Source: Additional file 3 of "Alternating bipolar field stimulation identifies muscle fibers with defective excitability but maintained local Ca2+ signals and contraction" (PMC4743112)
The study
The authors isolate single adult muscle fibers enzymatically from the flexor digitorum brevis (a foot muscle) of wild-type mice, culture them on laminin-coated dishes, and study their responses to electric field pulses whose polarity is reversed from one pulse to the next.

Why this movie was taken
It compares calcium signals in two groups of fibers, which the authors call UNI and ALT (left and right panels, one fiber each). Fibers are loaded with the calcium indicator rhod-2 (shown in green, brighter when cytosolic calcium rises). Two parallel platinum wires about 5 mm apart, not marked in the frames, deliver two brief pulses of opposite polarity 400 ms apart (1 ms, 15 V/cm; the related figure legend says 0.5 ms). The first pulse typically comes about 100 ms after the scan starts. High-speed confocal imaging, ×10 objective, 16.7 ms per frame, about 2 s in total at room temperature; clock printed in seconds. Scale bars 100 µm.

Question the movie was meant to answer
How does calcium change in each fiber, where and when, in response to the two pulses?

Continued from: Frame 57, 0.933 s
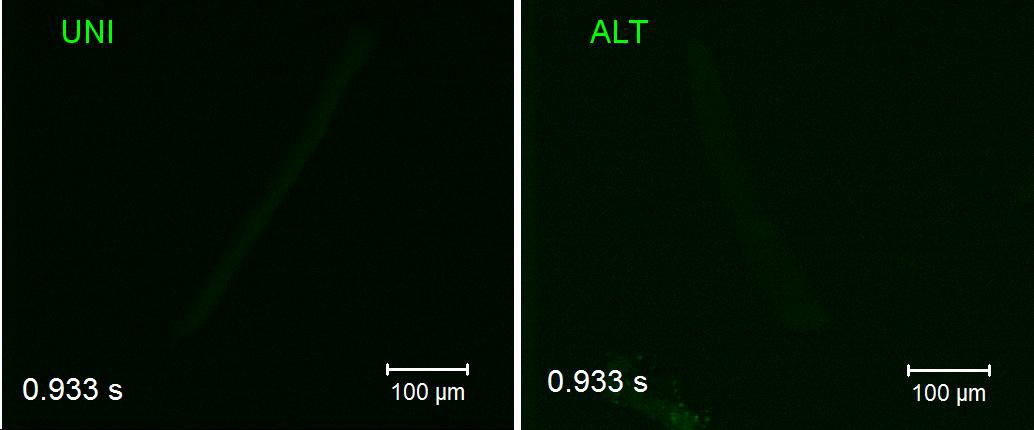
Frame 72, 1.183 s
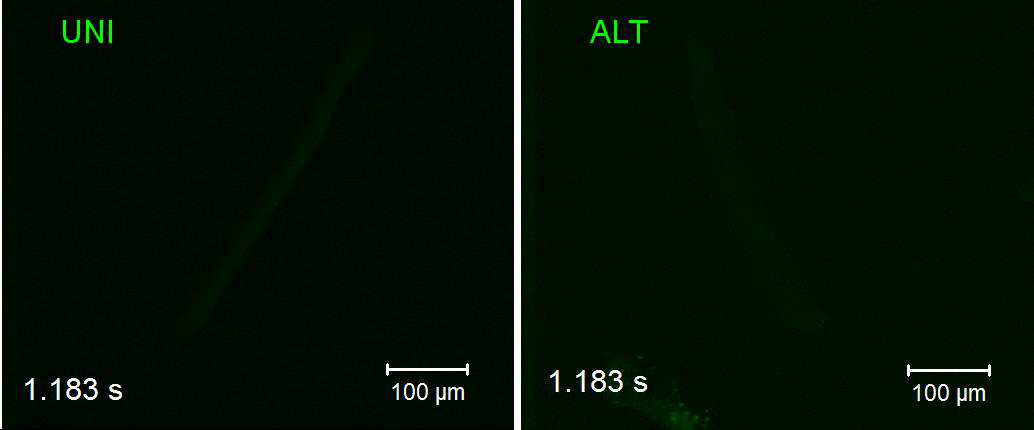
Both fibers stay at rest, with no visible event beyond the flicker between frames. The UNI fiber's ends hold their positions, so its second twitch leaves no lasting shortening. Rhod-2 is faint and even, but averaged over this quiet period it still sits about 20–30% above its level before the first pulse. In the ALT fiber a similar excess remains only at the two ends that released calcium, while the middle is unchanged. A residue confined to where release occurred is probably calcium still leaving parvalbumin, or held in mitochondria where rhod-2 can report it, and is too small to sustain contraction.

The interval includes 1.0 s, 400 ms after the second response, when a third pulse would have fallen had the train continued. Neither cell releases calcium then, as expected for a two-pulse protocol, which strengthens the view that RyR1 opened only in response to the field and not through a rhythm of the cells' own. Ends that do not brighten further also argue against gross membrane damage from the field, since a leaky sarcolemma would probably let calcium climb there. The quiet period adds nothing new about why excitation fails to spread in the ALT fiber.

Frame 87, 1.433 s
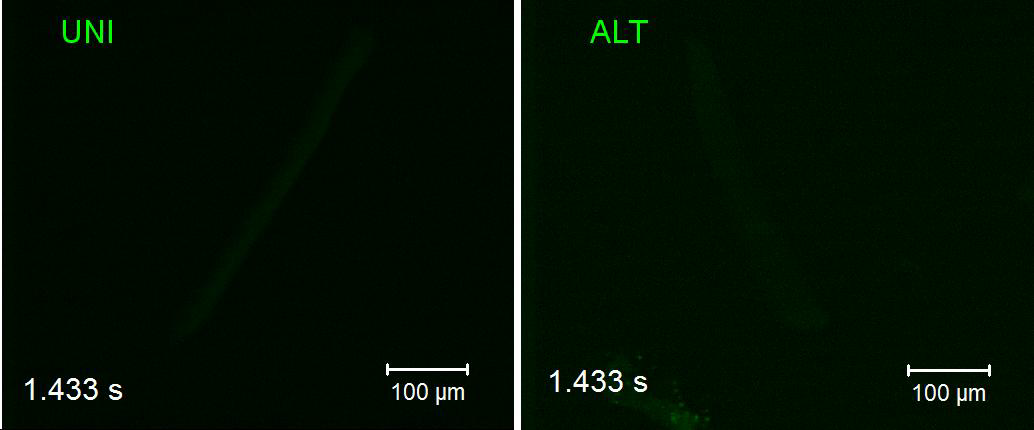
Both fibers remain at rest, about 0.8 s after their last release. Rhod-2 stays faint and even along the UNI cell, and the ends of both fibers hold their positions. The small residue left by the two responses is only edging downward, to roughly 15–25% above the starting level in the UNI fiber, too slowly to see from one frame to the next. The UNI fiber is not developing a slow contracture after its two twitches, and neither ALT end shows an afterresponse. Calcium removal therefore still slightly outpaces any leak, as expected while slow stores such as parvalbumin or mitochondria empty.

This longer quiet period makes slow, field-induced membrane damage less likely, since a growing leak should raise calcium rather than let it fall. It cannot show whether the ALT fiber's sodium channels are unavailable or its action potential simply fails to spread; a membrane-voltage recording would be needed for that.

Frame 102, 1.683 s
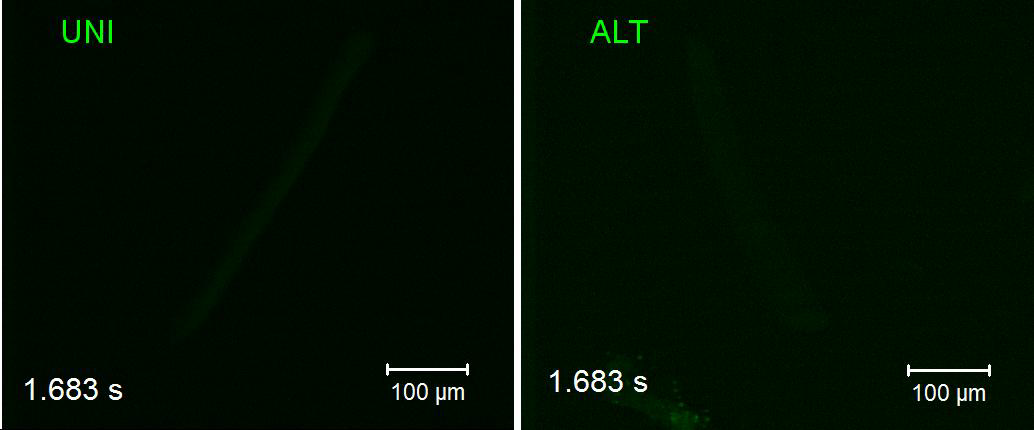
Both fibers stay at rest to 1.683 s, more than a second after their last release. Rhod-2 remains faint and even along each cell, and the ends hold still, so neither fiber shows a late wave, an afterresponse at an ALT end or a slow contracture. RyR1 channels appear to stay largely closed while SERCA offsets any leak.

The ALT fiber's stability makes gross injury an unlikely reason for its local responses, and my earlier word "defect" was too strong: this is a wild-type cell whose release and uptake work at both ends. One possibility is a partly depolarized resting membrane, perhaps a result of isolation or culture. In other work on skeletal muscle, modest sustained depolarization inactivates many Nav1.4 sodium channels while leaving Cav1.1 largely available, so a strong field could still trigger release at the cathodal end without a propagating spike. Rhod-2 does not report voltage, so this remains a guess.

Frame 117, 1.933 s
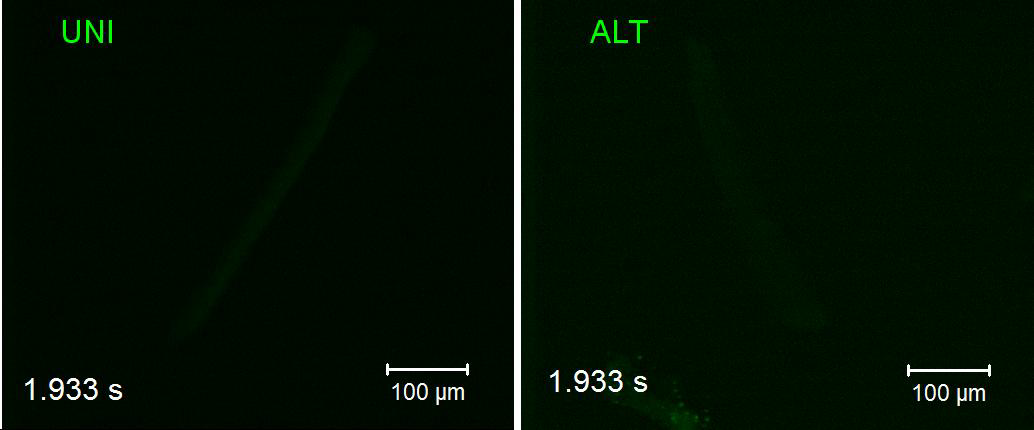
Both fibers end the recording at rest, about 1.3 s after their last release. Rhod-2 stays faint and the ends hold still within flicker, so RyR1 channels appear to remain largely closed.

Across the recording, the UNI fiber released calcium along its whole length and twitched to both pulses, as expected if an action potential spread through it each time. The ALT fiber released calcium only near one end per pulse, switching ends when polarity reversed and shortening much less. Depolarization of the cathode-facing end, acting on Cav1.1 without a propagating spike, remains the simplest explanation.

With one fiber per group and two pulses, the switch cannot be fully separated from pulse order in this movie alone. Companion recordings from the same study support the sodium-channel reading: a UNI fiber given tetrodotoxin, and another bathed without sodium, each answered at one end and then at the other, and the second fiber again released calcium throughout when sodium was restored. They do not show why an untreated fiber behaves this way; voltage imaging would help there.

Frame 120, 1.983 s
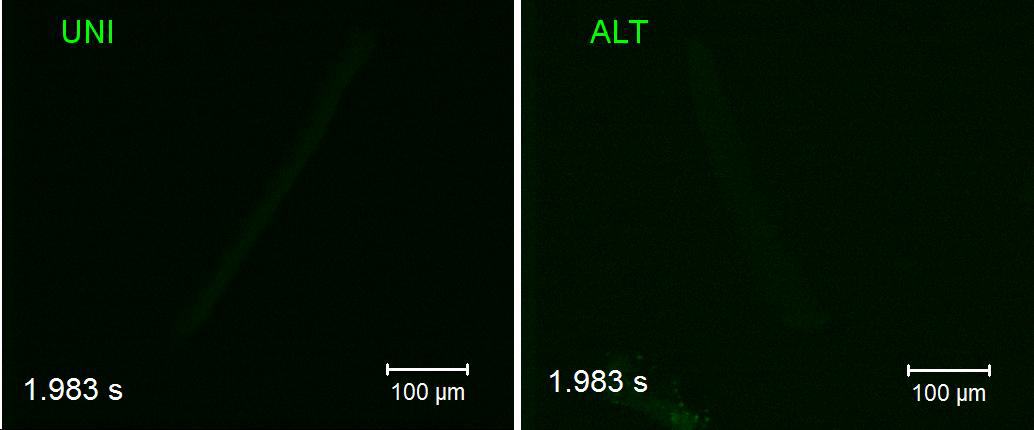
Both fibers simply remain at rest for these last 50 ms, about 1.4 s after the second release. Rhod-2 stays faint within frame-to-frame flicker and no end shifts, so there is no late release or contraction. The cells have not returned exactly to where they started: averaged over the closing frames, rhod-2 is still some 10–20% above its first level in the UNI fiber and at the responding ends of the ALT fiber, though not in its middle, so slow calcium removal is probably still finishing.

The quiet ending leaves the earlier interpretation unchanged: the fibers differ in how far each pulse's excitation reaches, while both can release and clear calcium. Passive depolarization alone would not easily explain the UNI response, because the anode-facing end should be hyperpolarized during the pulse, yet it released calcium too. A propagated action potential accounts for that, whereas the ALT fiber apparently lacked one. Why it did so remains open, since rhod-2 reports calcium and not membrane voltage.

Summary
In a muscle fiber, an action potential travels along the sarcolemma and into the T-tubules, where Cav1.1 opens RyR1. Released calcium drives crossbridges until buffering and SERCA uptake lower it again. Both fibers rested until 0.183 s. At 0.200 s the UNI fiber released calcium along its whole length within one frame, rhod-2 rising about tenfold, while the ALT fiber released it only over about the third farthest from the speckled cell. The UNI fiber shortened by 8–10% by 0.233 s and had relengthened by 0.400 s. At 0.600 s the reversed pulse again activated the whole UNI fiber, its squared-off end reaching peak one frame late, but in the ALT fiber it activated the opposite end. The UNI fiber twitched again, regaining nearly half its shortening by 0.683 s and the rest by about 0.85 s, whereas the ALT fiber shortened by only about 2–4%. Both then stayed quiet to 1.983 s. Most simply, an action potential spread in the UNI fiber, while the ALT fiber responded only where the field directly depolarized it.

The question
In the UNI fiber, calcium rises along the whole length at 0.200 s and again at 0.600 s, completing at one end by 0.616 s, then falls by half in about 35–45 ms, regardless of polarity. In the ALT fiber, calcium rises near one end at 0.200 s and near the other at 0.600 s, fading toward a middle that does not measurably respond. The frames at 0.217 and 0.616 s show each silent end still near rest, ruling out scan timing. The movie answers where and when clearly, to about one frame, for these two fibers. It answers why only partly: voltage and electrode polarity are not shown, and one fiber represents each group. Companion recordings from the same study add that UNI fibers in tetrodotoxin or without sodium also respond at alternate ends, which supports loss of sodium-dependent spread.

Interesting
First, each local ALT response has a graded edge. This probably maps the field-induced depolarization, which should be weakest at mid-fiber. A weak local spike that dies out is an alternative, since in depolarized mouse fibers non-conducting spikes also leave a calcium gradient (PMC8730720). The tetrodotoxin recording shows that local release does not need sodium channels, so I favor the first, with moderate confidence. Imaging voltage while varying field strength in untreated ALT fibers would decide.

Second, the ALT fiber's local contraction relaxes slowly. After the second pulse it regains half its length only about 165 ms after release, against about 85 ms in the UNI fiber, although its calcium clears about as fast. The silent, attached remainder may damp recoil. I am fairly sure of the timing, which a brightfield recording of the same two fibers shows clearly, less of the cause. Tracking sarcomere length on stronger or weaker adhesion would test it.

Third, rhod-2 stays some 10–20% above its starting level more than a second after the last pulse, only where calcium was released; the ALT middle shows none. I am confident of the residue. Parvalbumin unloading into SERCA or calcium held in mitochondria, where rhod-2 can accumulate, could explain it. Blocking the mitochondrial uniporter, or using a strictly cytosolic indicator, would separate these.

